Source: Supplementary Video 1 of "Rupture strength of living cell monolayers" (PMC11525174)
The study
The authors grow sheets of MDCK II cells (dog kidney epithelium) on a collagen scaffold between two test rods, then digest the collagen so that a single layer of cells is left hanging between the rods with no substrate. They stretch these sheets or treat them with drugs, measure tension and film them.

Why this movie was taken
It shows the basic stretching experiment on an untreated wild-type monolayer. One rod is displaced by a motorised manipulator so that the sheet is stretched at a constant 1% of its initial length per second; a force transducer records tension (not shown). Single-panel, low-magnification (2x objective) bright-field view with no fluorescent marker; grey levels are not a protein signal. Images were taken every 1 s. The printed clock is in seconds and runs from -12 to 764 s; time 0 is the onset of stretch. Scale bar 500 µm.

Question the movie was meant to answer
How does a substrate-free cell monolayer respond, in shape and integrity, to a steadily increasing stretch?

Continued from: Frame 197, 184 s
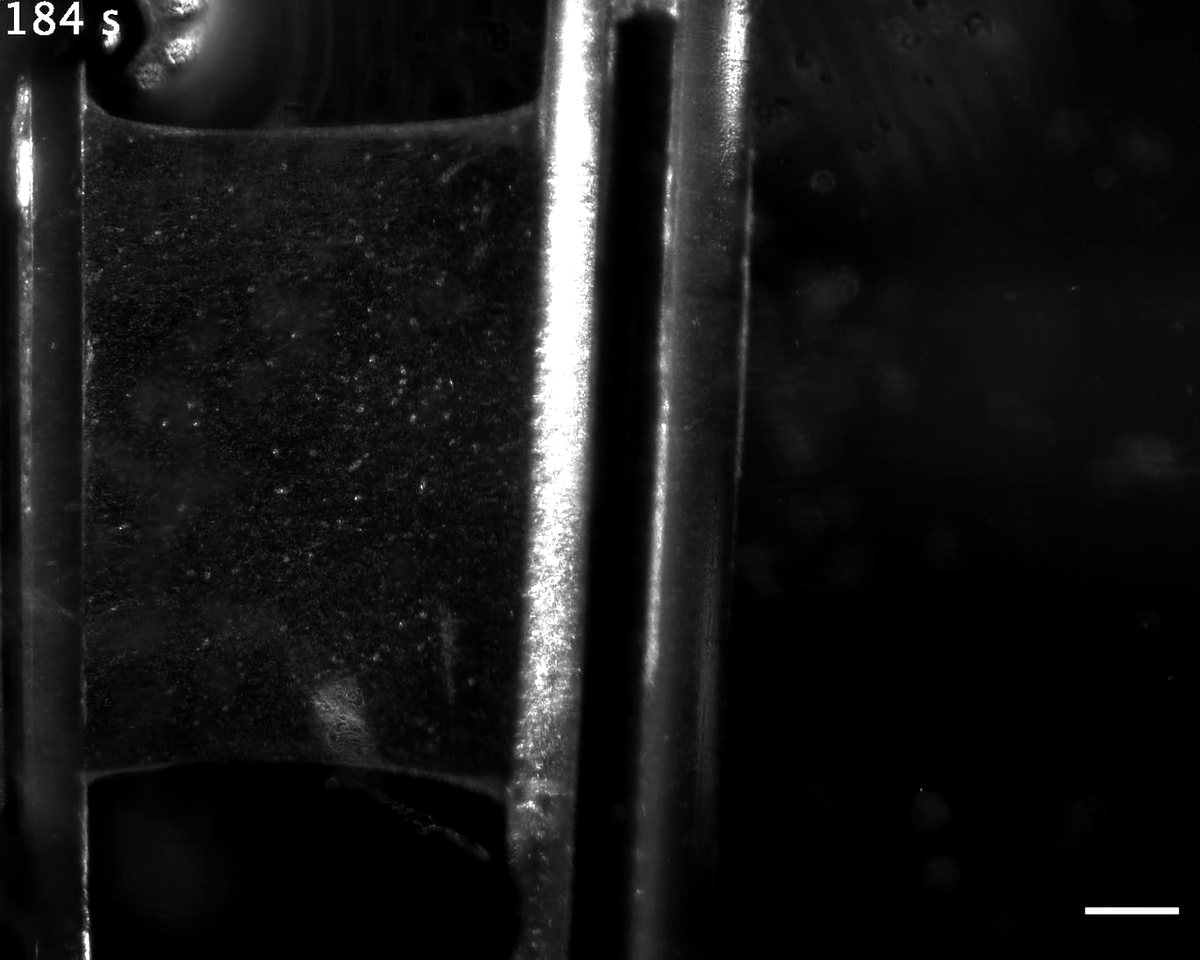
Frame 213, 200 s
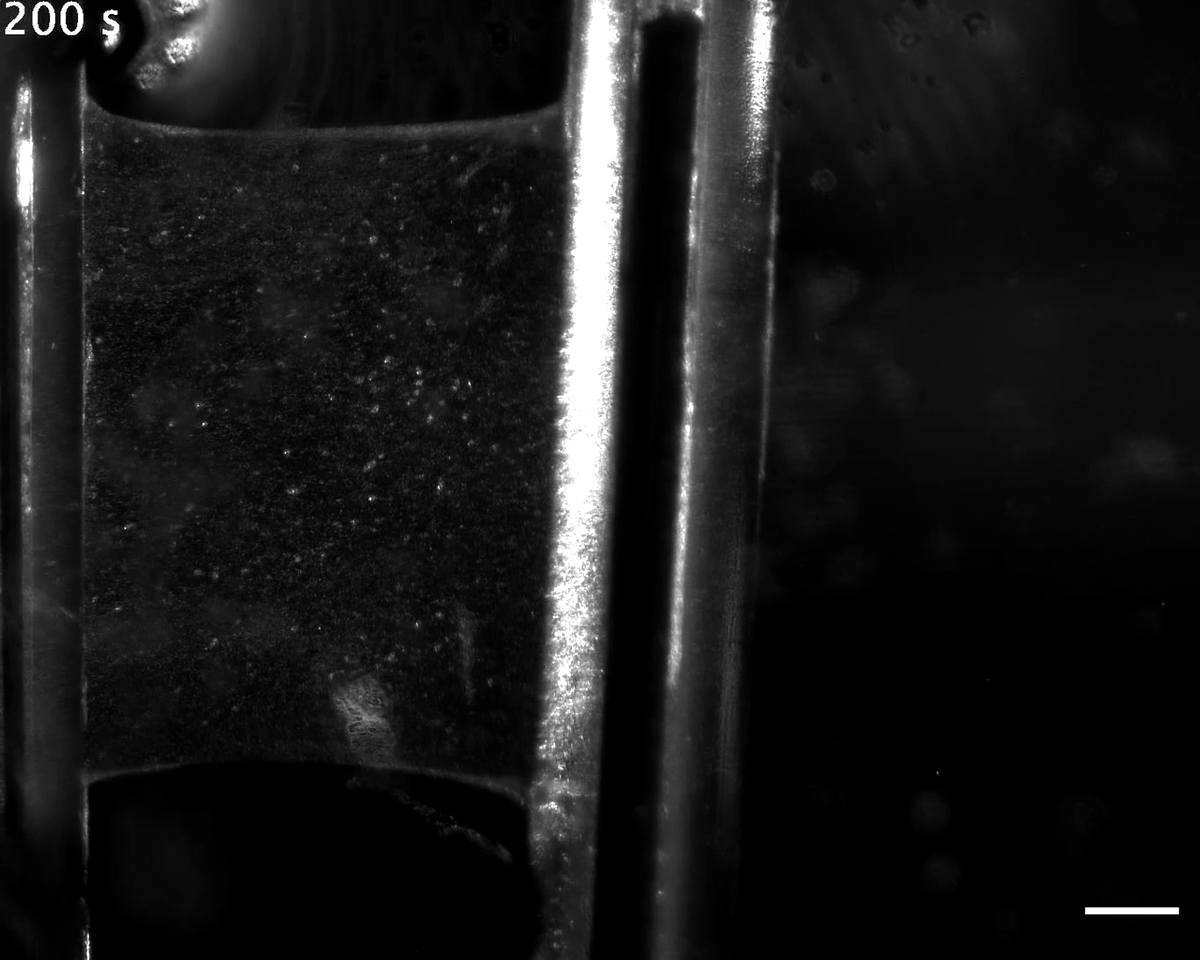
The monolayer remains a continuous sheet as it reaches about 2.5 times its starting length, beyond the doubling that earlier work on suspended MDCK sheets showed they can survive. Its span grows from about 2.4 to 2.5 mm. Interior specks spread evenly by about 4%, with the rest of the 5% added beside the stationary rod and no hole, margin notch or gap resolved.

Each cell is now being lengthened more slowly relative to its current size. The rod advances at a fixed speed, so the same pull that first added nearly 1% per second now stretches the interior cells by only about 0.25%. If actomyosin turnover has stayed constant, the cortex has more time to relax per unit of extension, so its viscous share of tension should fall. Longer-lived elastic elements, probably keratin filaments anchored at desmosomes, would then carry a larger share. Slower relative stretching does not unload the junctions: total strain still rises, and the stationary rod keeps drifting toward the pull, as expected if tension is growing.

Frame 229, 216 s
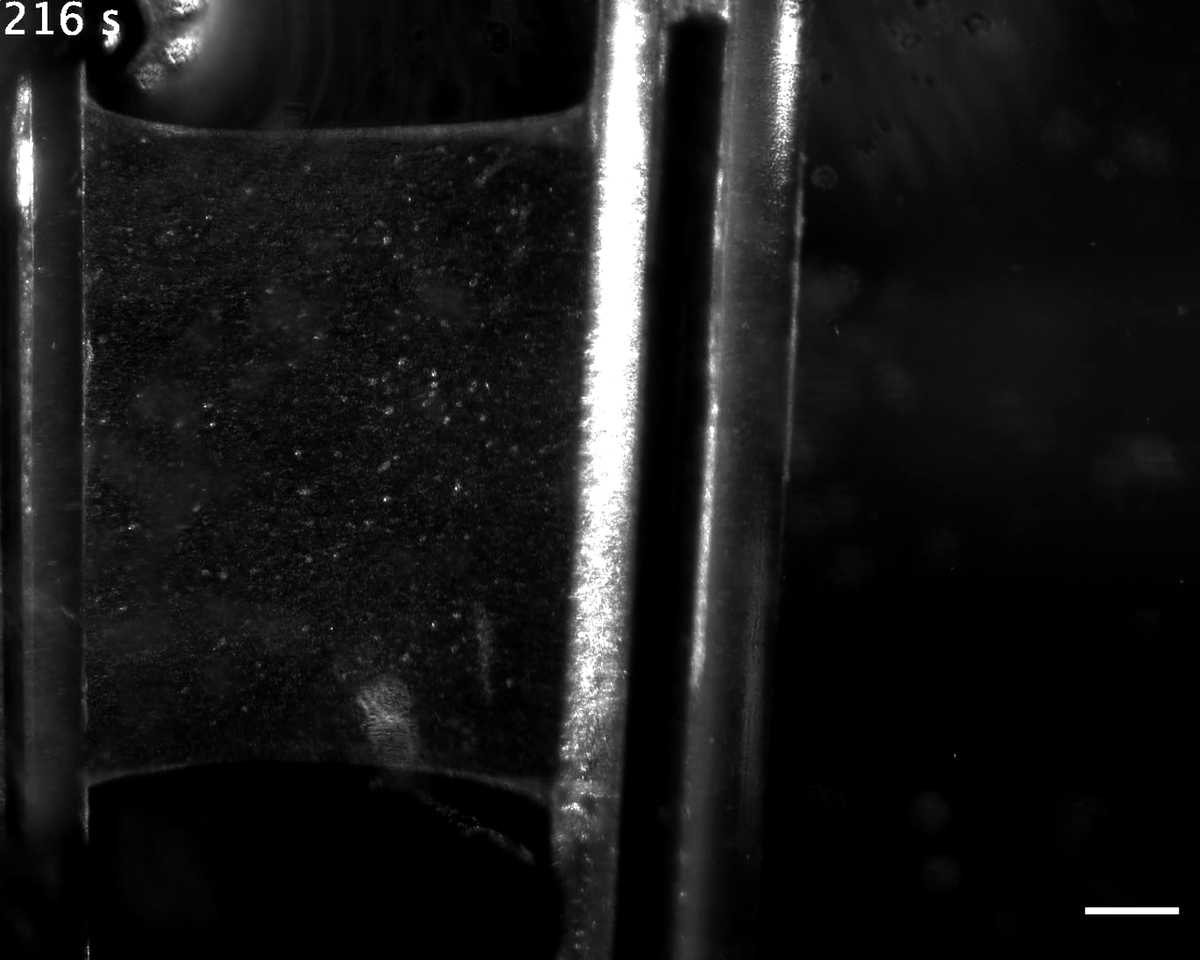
The monolayer still carries the ramp as one continuous solid sheet, with its cells now about 2.6 times their starting length and no hole or margin notch resolved. Its span grows steadily from about 2.5 to 2.65 mm. Interior specks spread by about 4% against 5% for the span, and the missing length lies beside the stationary rod. Width stays near 3.4 mm, so no band of cells within the span is giving way. The stationary rod keeps drifting toward the pull at its faster rate, so the load on the tissue is probably still climbing despite that slippage.

A 2.6-fold growth in area makes surface supply a real constraint. Lipid bilayers generally rupture after only a few percent of direct stretch, so the cells' membranes cannot simply be stretching. Beyond unfolding their reserves, cells may redeploy membrane from side walls that shorten as they thin; basal and lateral surfaces are continuous, whereas tight junctions separate the apical surface. This is inference, as neither membrane nor junctions are resolved here.

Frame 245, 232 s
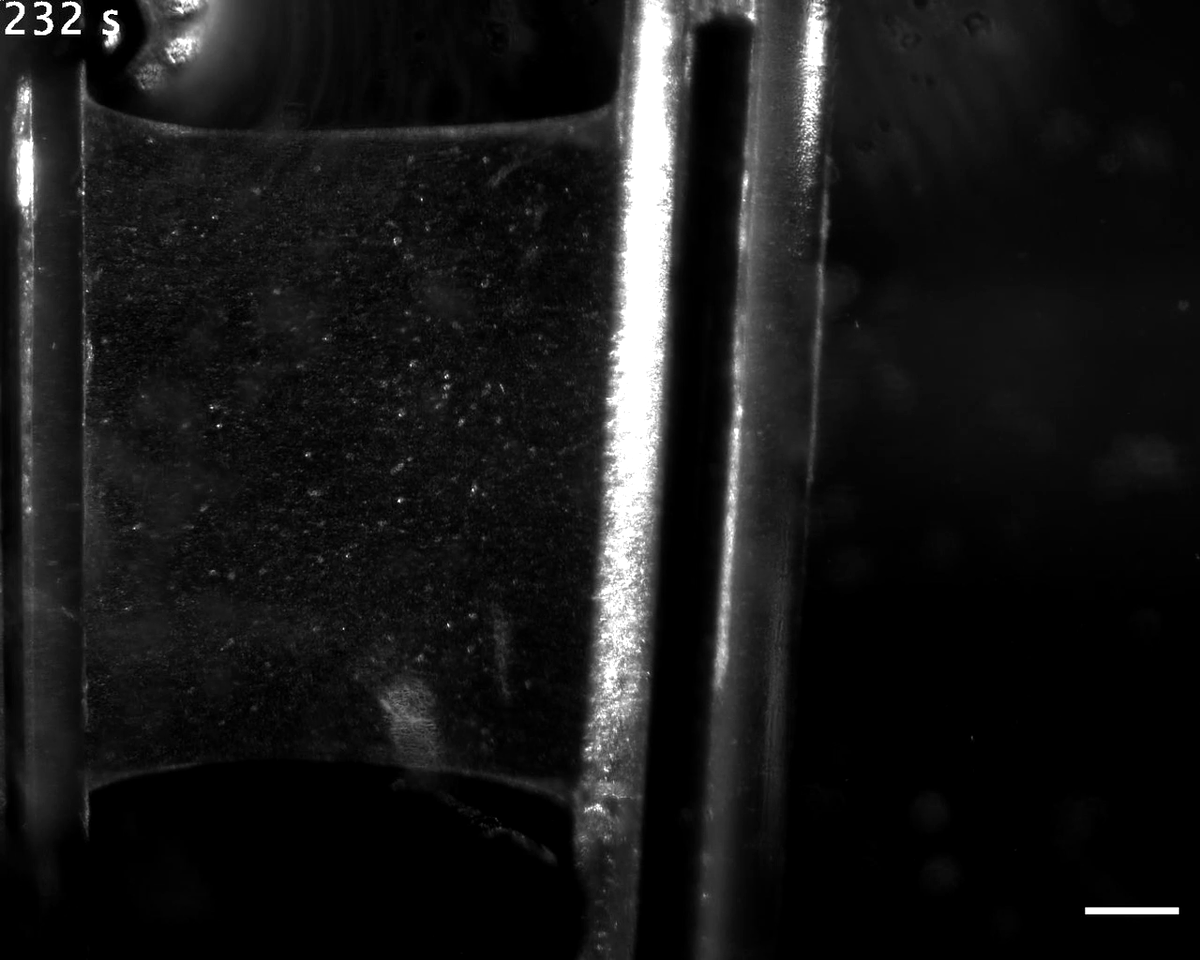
The monolayer still holds as one sheet, but its anchorage is probably now yielding at both rods. Its span grows steadily from about 2.65 to 2.8 mm, 2.9 times its starting length, while interior specks have spread only about 2.7-fold. In this interval they separate by 3.5% against the span's 5%. About 14 µm of the extra length appears beside the stationary rod and some 20 µm beside the moving one, where specks begin to fall behind the rod, first near one free margin. Width stays near 3.4 mm, the free margins are smooth, and I resolve no hole.

Volume-conserving cells would now average a little over a third of their original thickness. MDCK cells are typically around 10 µm tall, so nuclei are probably being flattened or elongated too, adding another deformable element inside each cell.

Straightening of slack keratin may also no longer be enough. Isolated intermediate filaments can stretch more than twofold as their coiled coils unfold, so the network could keep lengthening without snapping. Neither nuclei nor filaments are visible here.

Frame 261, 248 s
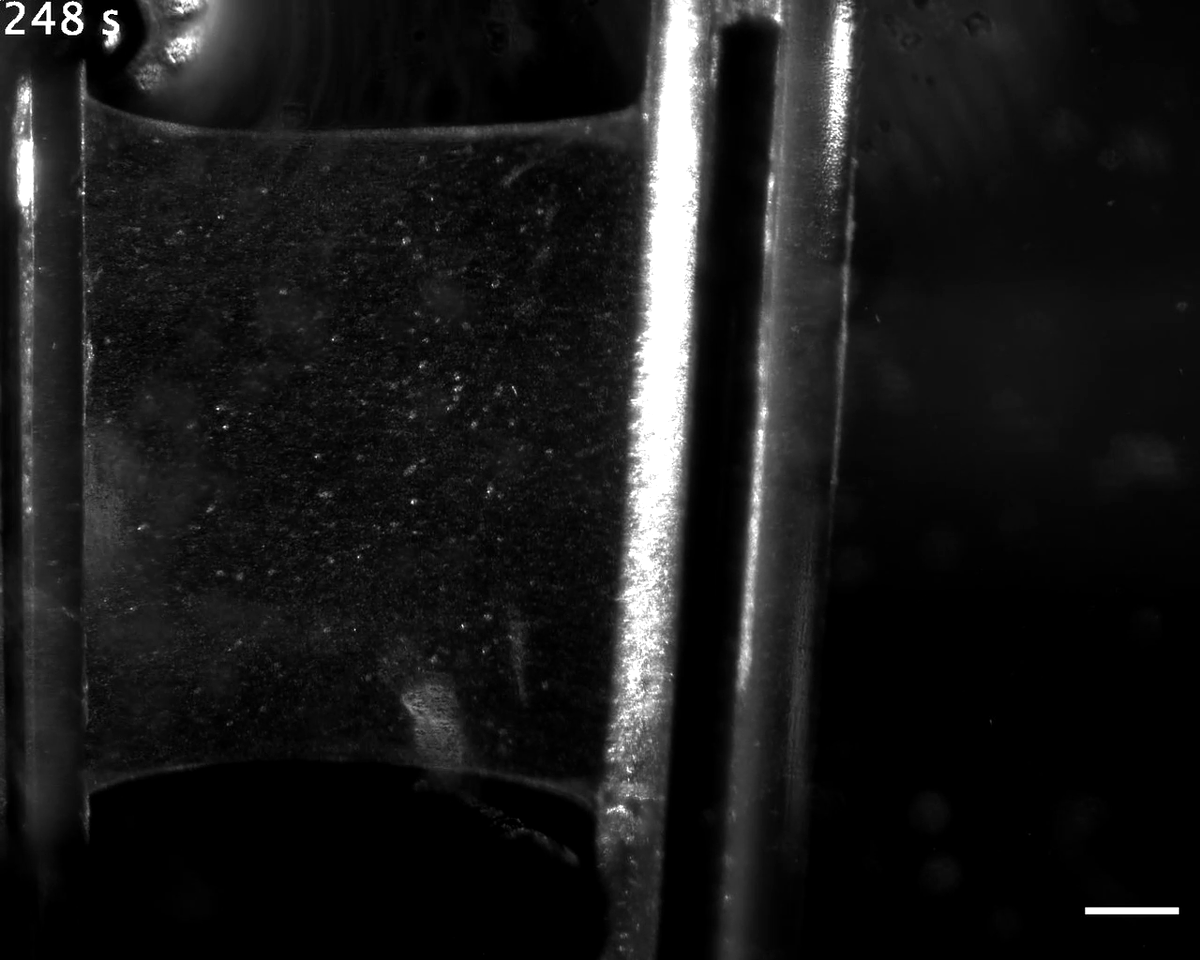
The monolayer keeps stretching without visible rupture, but more than a third of its new length probably comes from tissue slipping off the rods. The span reaches about 2.9 mm, roughly three times the starting length. It grows by nearly 5%, yet interior specks spread apart by only about 2.7%. Some 15 µm of the difference appears at the stationary rod and nearly 40 µm at the moving rod. There specks emerge from the glare and drift into the span side by side, with little extra separation between them. That pattern fits cells sliding off the rod better than a narrow band of cells stretching hard.

Cells where the free margins flare onto the rods probably work under the harshest conditions, because soft tissue meets a rigid boundary and stress can concentrate there. Those corners remain attached and the margins smooth, so cell-cell adhesion is holding better than rod anchorage. A hazy patch brightens beside the stationary rod from about 230 s. It travels over the tissue specks rather than with them and no gap opens there, so it is probably a reflection, not damage.

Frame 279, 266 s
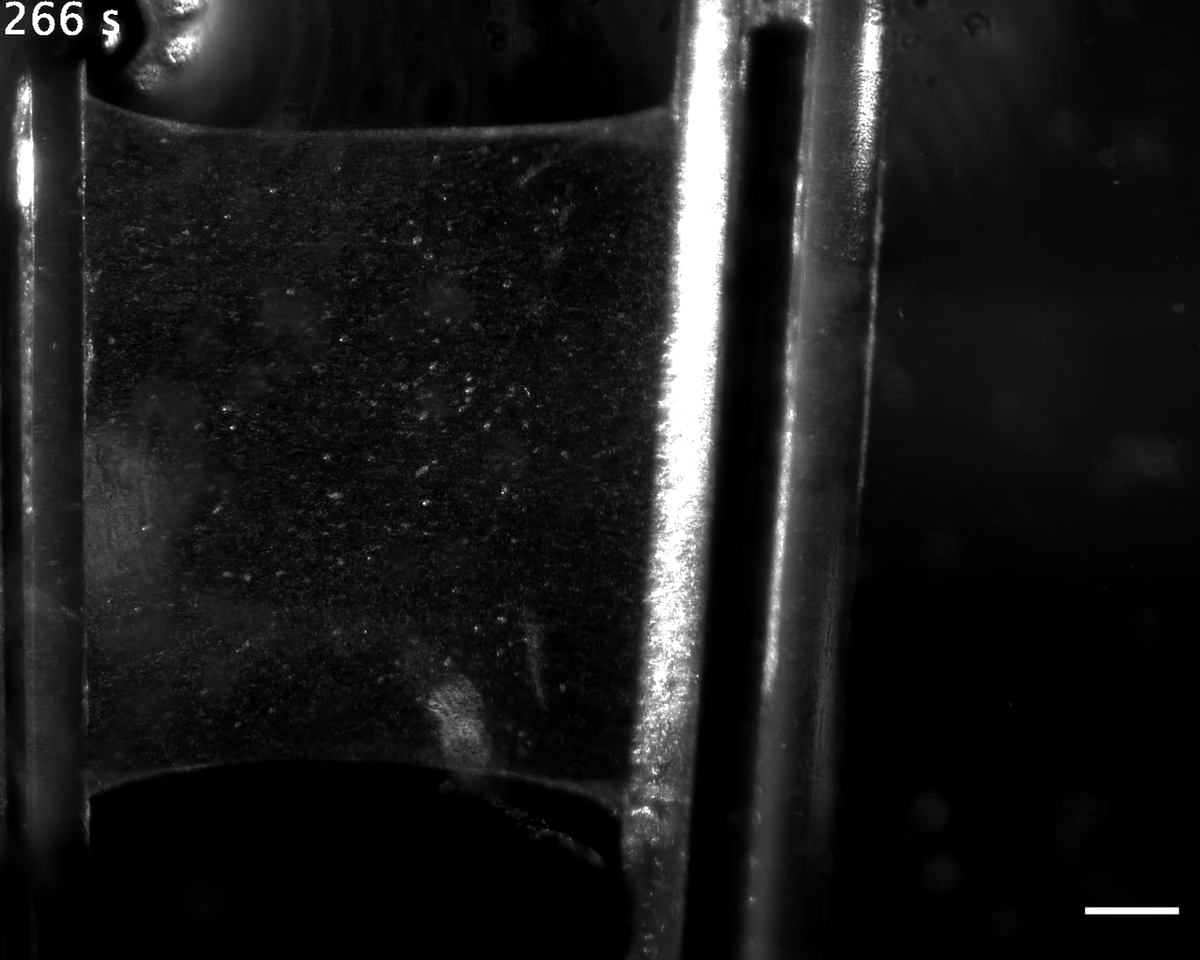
The monolayer still holds as one sheet, but cells at both rods no longer follow their anchorage. The span grows from about 2.9 to 3.05 mm, roughly 3.2 times its starting length, or 5%. Interior specks spread by only about 2.6%, so the cells themselves have stretched about 2.8-fold. Roughly 50 µm of the new length appears at the moving rod and 17 µm at the stationary one.

Fresh specks keep emerging from the moving rod's border and travel inward almost in parallel. Cells in a softening strip should instead pull steadily away from one another, so peeling or sliding of attached cells is the better reading. This spares my case that stiffening keeps interior strain even, because the interior is still uniform. The stationary rod continues to drift toward the pull, so slipping anchorage probably still transmits a growing load.

I resolve no hole, margin notch or visible gap at either rod, and the width stays near 3.4 mm, so junctions hold the tissue together.

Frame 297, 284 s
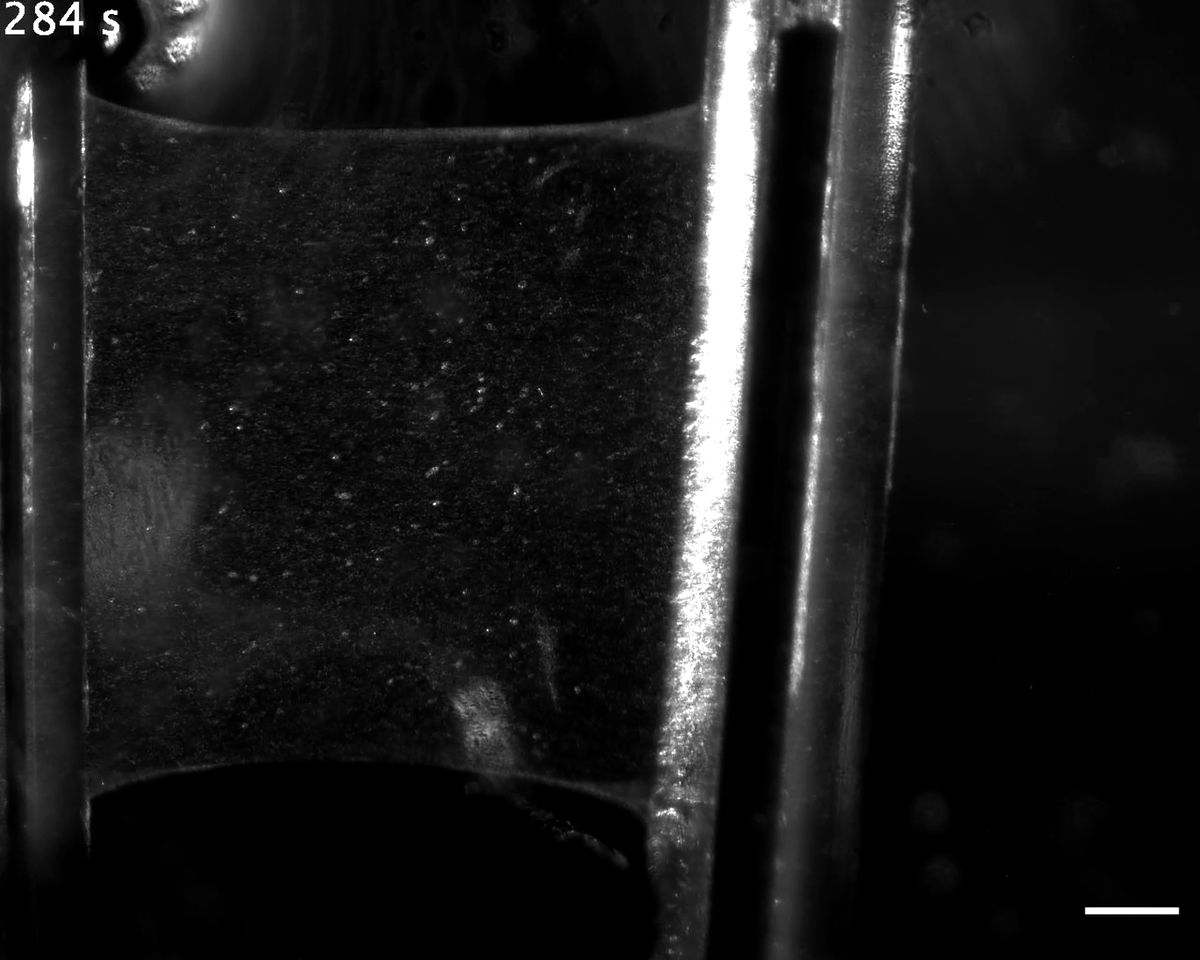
The monolayer stays continuous while slippage at the moving rod becomes a steady process. The span grows by about 5%, from 3.05 to 3.2 mm, roughly 3.3 times its starting length. Interior specks spread by only about 2.5%, and more than 50 µm of the added length appears at the moving rod.

The glare border along the moving rod becomes more serrated mid-way along it, and a pale web widens where one free margin flares onto that rod. Both could mean that cells there are being pulled off the rod into the span, with some adhesions still holding as tethers. Light catching tissue at a changing tilt could look similar, but specks now enter the span from this border and move on together, so I favour slippage over softening of the cells themselves.

The imposed ramp therefore reaches the interior cells at roughly half strength, which would slow the rise of load on their junctions. I resolve no hole or margin notch, and width stays near 3.4 mm, so cell-cell junctions still carry the load.

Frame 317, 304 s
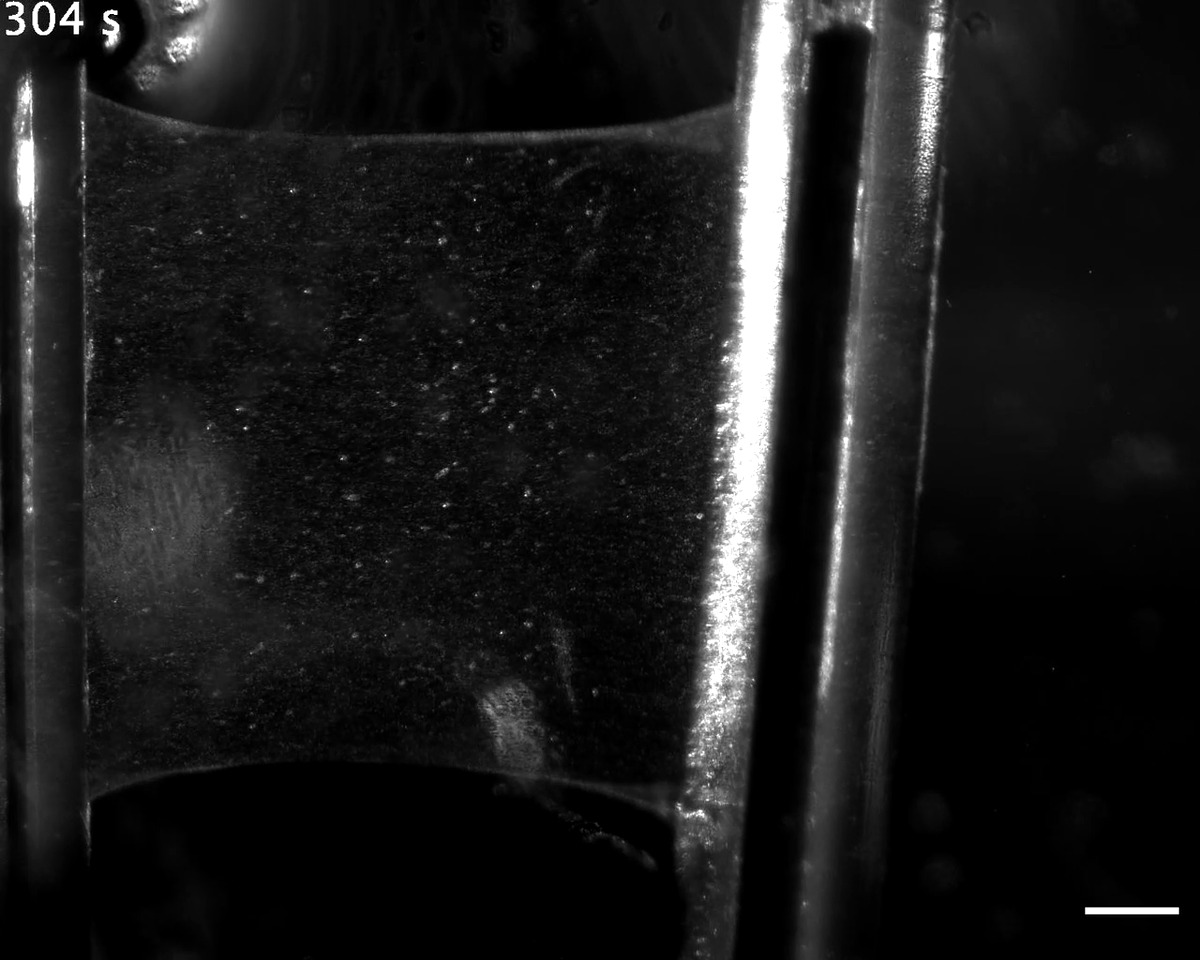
The monolayer is sliding or peeling off the moving rod, so much of the added length no longer stretches its cells. The span grows about 5%, from 3.2 to nearly 3.4 mm, but specks within about 0.3 mm of that rod advance only about 90 µm while the rod advances 160 µm. New specks emerge from the rod's glare into the span, and no gap opens there.

Specks either side of mid-span separate by only 2-3%, so rod separation now overstates cell strain: the interior has stretched about threefold, the rods have separated about three and a half-fold. A smaller share of the slippage continues at the stationary rod. Cells held to the rods by their adhesions to whatever remains of the coating probably let go one patch after another, which would limit the load they pass on.

One free margin carries a thick, light-scattering edge band with a blunt end near mid-span, and the edge dips slightly where the band stops. No hole is resolved, so cell-cell junctions seem to outlast anchorage to the rod.

